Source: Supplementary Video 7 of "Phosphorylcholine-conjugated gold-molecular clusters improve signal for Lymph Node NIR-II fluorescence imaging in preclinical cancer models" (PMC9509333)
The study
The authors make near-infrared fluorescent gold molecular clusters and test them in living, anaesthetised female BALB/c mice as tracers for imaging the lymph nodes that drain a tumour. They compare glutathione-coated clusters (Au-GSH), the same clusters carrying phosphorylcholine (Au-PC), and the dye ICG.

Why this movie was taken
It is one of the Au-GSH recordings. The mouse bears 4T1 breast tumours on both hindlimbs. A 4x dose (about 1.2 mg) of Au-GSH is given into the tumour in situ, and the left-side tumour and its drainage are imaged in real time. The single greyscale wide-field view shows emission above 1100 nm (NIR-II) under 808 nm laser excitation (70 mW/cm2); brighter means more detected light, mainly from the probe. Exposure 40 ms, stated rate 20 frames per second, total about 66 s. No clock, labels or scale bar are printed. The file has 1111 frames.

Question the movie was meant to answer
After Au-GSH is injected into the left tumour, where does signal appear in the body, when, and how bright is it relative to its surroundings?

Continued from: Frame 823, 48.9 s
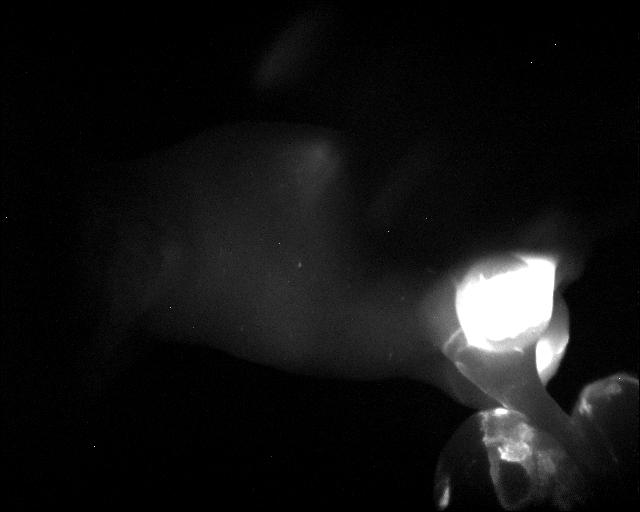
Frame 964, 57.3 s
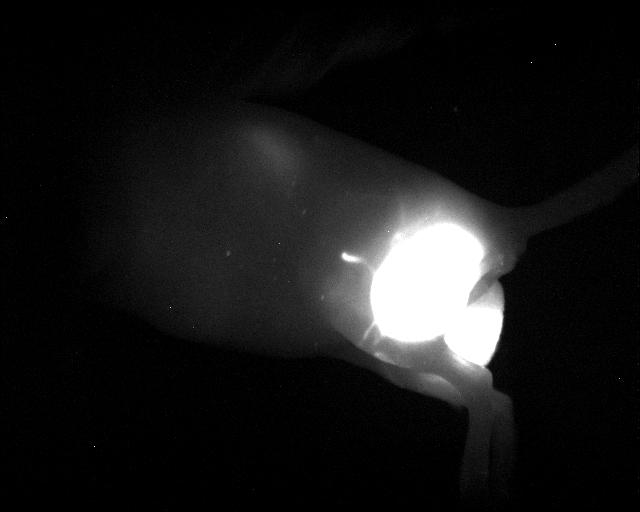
The left tumour's marginal outlets have kept their Au-GSH through the wiping and stretching, and drainage still shows no advance beyond them. The head-side spur is uncovered at 49.0 s with its bright tip and thin bent neck, and it keeps this form as the hindquarters are partly covered again around 50 s, as the limb is released around 54.5 s and as the trunk shifts headward by 57.3 s. The tip was therefore neither wiped away nor emptied, which favours probe held under the skin, probably in a peritumoural lymphatic.

The ventral lines and the faint dorsal channels also return, and the third channel's headward arm can still be traced at 51 and 56 to 57 s. The saturated tumour looks rounder and larger as tension eases; with no needle present, tissue recoil and fuller illumination explain this better than new delivery. More of the right tumour and the lit far thigh appear as the limbs settle, so neither is fresh drainage. The dorsal flank patch moves with the trunk without clearly brightening, and no node appears.

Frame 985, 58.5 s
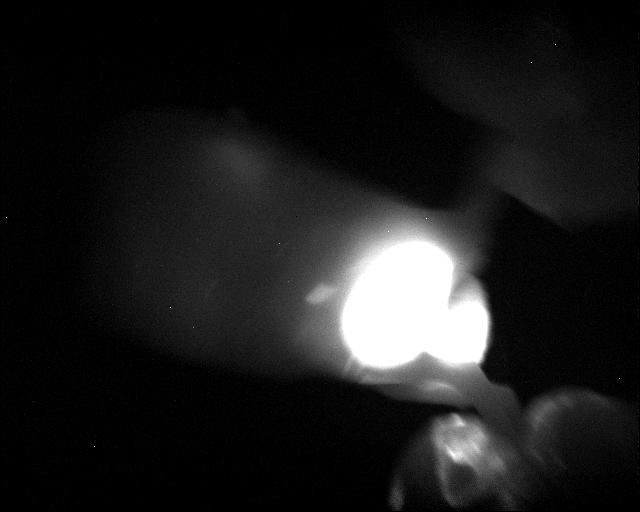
Drainage from the left tumour makes no visible advance during a brief rest, about 55 s after Au-GSH first appeared there. From 57.4 to 58.3 s, the head-side spur, ventral lines and dorsal channels hold their length and brightness. The push from injection has probably eased, leaving slower lymphatic pumping. The spur's bright tip lies toward the flank, where the inguinal node is expected, but its narrow shape and thin neck fit a vessel segment better than a node. A popliteal node could be hidden by the tumour's glare, so only the exposed flank can be called node-free.

By 58.5 s gloved hands hold the limb and cover the tail base, and the hindquarters move ventrally and headward. The spur broadens and dims through blur, which also hides the dorsal channels, so neither is emptying. The right tumour is turned further into view. Patchy signal on the glove again suggests carried probe. The dorsal flank patch had stayed steady before this movement.

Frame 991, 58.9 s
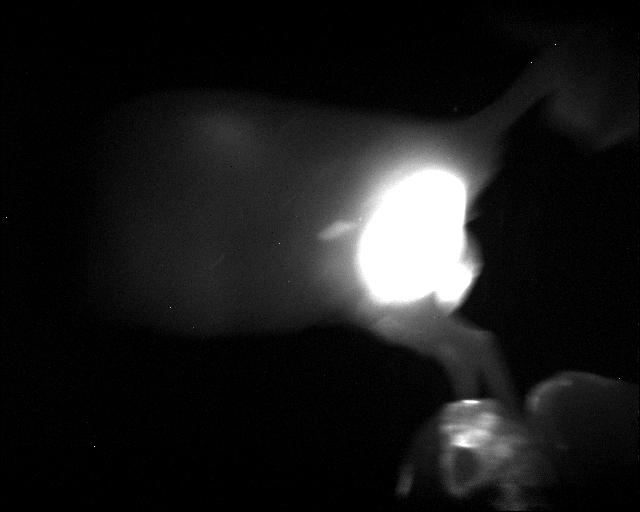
The hands drag the hindquarters first headward, then tailward and dorsally, and the left tumour carries its Au-GSH depot along, still saturated. Nothing shows new drainage. The head-side spur is drawn into a thin line along the body's axis at 58.6 s and a slanting streak afterward, matching the changing direction of movement. Its apparent length here is therefore mostly motion blur of a small, bright source, probably the spur's tip, rather than a vessel filling or contracting.

The paired ventral lines fade as the limbs are stretched and are not resolved by 58.9 s. Blur or altered viewing angle probably hides them, but flattened skin creases would also disappear, so their return at rest would help decide.

The right tumour shrinks from view because the left hindquarters now overlap it, not because probe has cleared. The dorsal flank patch follows the trunk without clearly brightening, as expected for signal held inside the body. No node appears on the exposed flank.

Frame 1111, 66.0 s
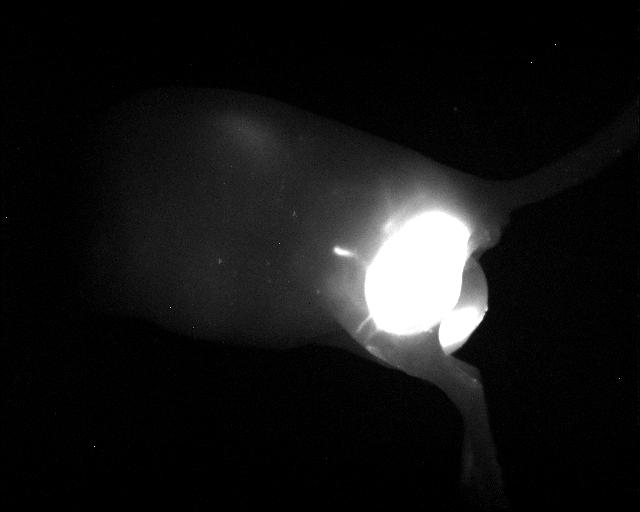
Drainage from the left tumour has not visibly gone past the first short channels, about 63 s after Au-GSH appeared there. As the hands steady and then release the limbs, the head-side spur recovers its bright tip and dim neck by 60.1 s and swings with the tissue without lengthening. The paired ventral lines return on the same paths and persist to the end, which favours filled peritumoural vessels, though creases could re-form. The dorsal streak and its fine branches return too, and the third channel still climbs from the dorsal head-side margin, its headward arm barely visible at 66.0 s. The depot remains saturated, so slow loss from it would be hidden.

The right tumour and lit far thigh come and go as the limbs overlap, so neither reports transport. The dorsal flank patch looks sharper and more elongated from 62.4 s, but the trunk has rolled and stopped moving; a kidney remains probable, without clear evidence of new uptake. No node stands out on the exposed flank. In the companion right-tumour recording a bright vessel crosses most of the flank within about 10 s of injection, so drainage can be far faster than here. The left outlets may have received less pressure, be blocked at a valve or drain deeper, and a deep or glare-hidden node cannot be excluded.

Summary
Fluid in a tumour can enter lymphatics at its margin, which carry it to filtering nodes. At 0.0 s the left tumour is dark, while the right already appears loaded. Au-GSH enters the left tumour at about 3.4 s and saturates its image by 6.4 s, as expected for injection-driven bulk flow. By 3.7 s it has burst into a dorsal streak and a ventral streak, too fast for lymphatic pumping. A head-side spur follows at 8.7 s and lengthens until about 11 s, and a third, fainter channel emerges dorsally by 9.5 s and bends headward by 12–13 s. Paired ventral lines, seen at 13.6 s and again from 17.1 s, are probably the first ventral streak uncovered. These are probably peritumoural lymphatics loaded by raised interstitial pressure, though veins are possible. The needle leaves at about 17.5 s, returns at 19.0 s and leaves finally by 25.9 s. Handling then bends, stretches and covers the hindquarters, causing darkness at 30.5 and 48.5 s that is not clearance. The outlets return each time on much the same paths. By 66.0 s no front has clearly advanced beyond them, perhaps because injection pressure had eased.

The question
The movie answers this partly. Signal appears in the left tumour at about 3.4 s, in dorsal and ventral streaks at 3.7 s, and in the head-side spur and third channel at 8.7–9.5 s; 16.9 and 66.0 s show the outcome. The tumour is saturated, so it far outshines the flank by an unmeasurable ratio. The spur's tip also reaches saturation, at least four times the adjacent skin at 66.0 s in displayed brightness. The dorsal streak starts bright and loses contrast, and the third channel is only slightly brighter than the skin beside it. No node can be identified with confidence. The spur's tip lies near the expected inguinal node, so a small or partly filled node remains possible, although its narrow shape suggests a vessel. The dorsal flank patch, about twice the flank's brightness, predates left injection and shows no clear new uptake.

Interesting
1. The head-side spur keeps a bright tip and thin neck through stretching, and stops lengthening early, whereas in the companion right-tumour recording a vessel crosses most of the flank within about 10 s. The tip could be a wider or shallower lymphatic segment, held up at a valve, or the edge of the inguinal node. I am fairly confident that probe is held there under the skin, but unsure what holds it. Lower-exposure imaging at matched injection pressure, then dissection with LYVE-1, podoplanin and CD31 staining, would test this.

2. The left depot looks uneven when partly shaded at 48.0–48.3 s, with a core and a separate tail-side crescent. Injection may split dense tumour matrix along tracks, leaving some margins poorly drained. My confidence is low to moderate, because shadow could shape the pattern. Unsaturated imaging and tumour sections, at several injection rates, would help.

3. The dorsal flank patch glows at 0.0 s and shifts relative to the skin at 41.9 s. It may be a kidney clearing probe from the right tumour; moderate confidence. The companion recording supports this: there the body starts dark and a dorsal patch emerges about 15 s after right-tumour injection, although it cannot prove that this is the same mouse. Glutathione-coated gold clusters are known to clear through the kidney [PMC4345316]. Urine and excised kidneys would test it.

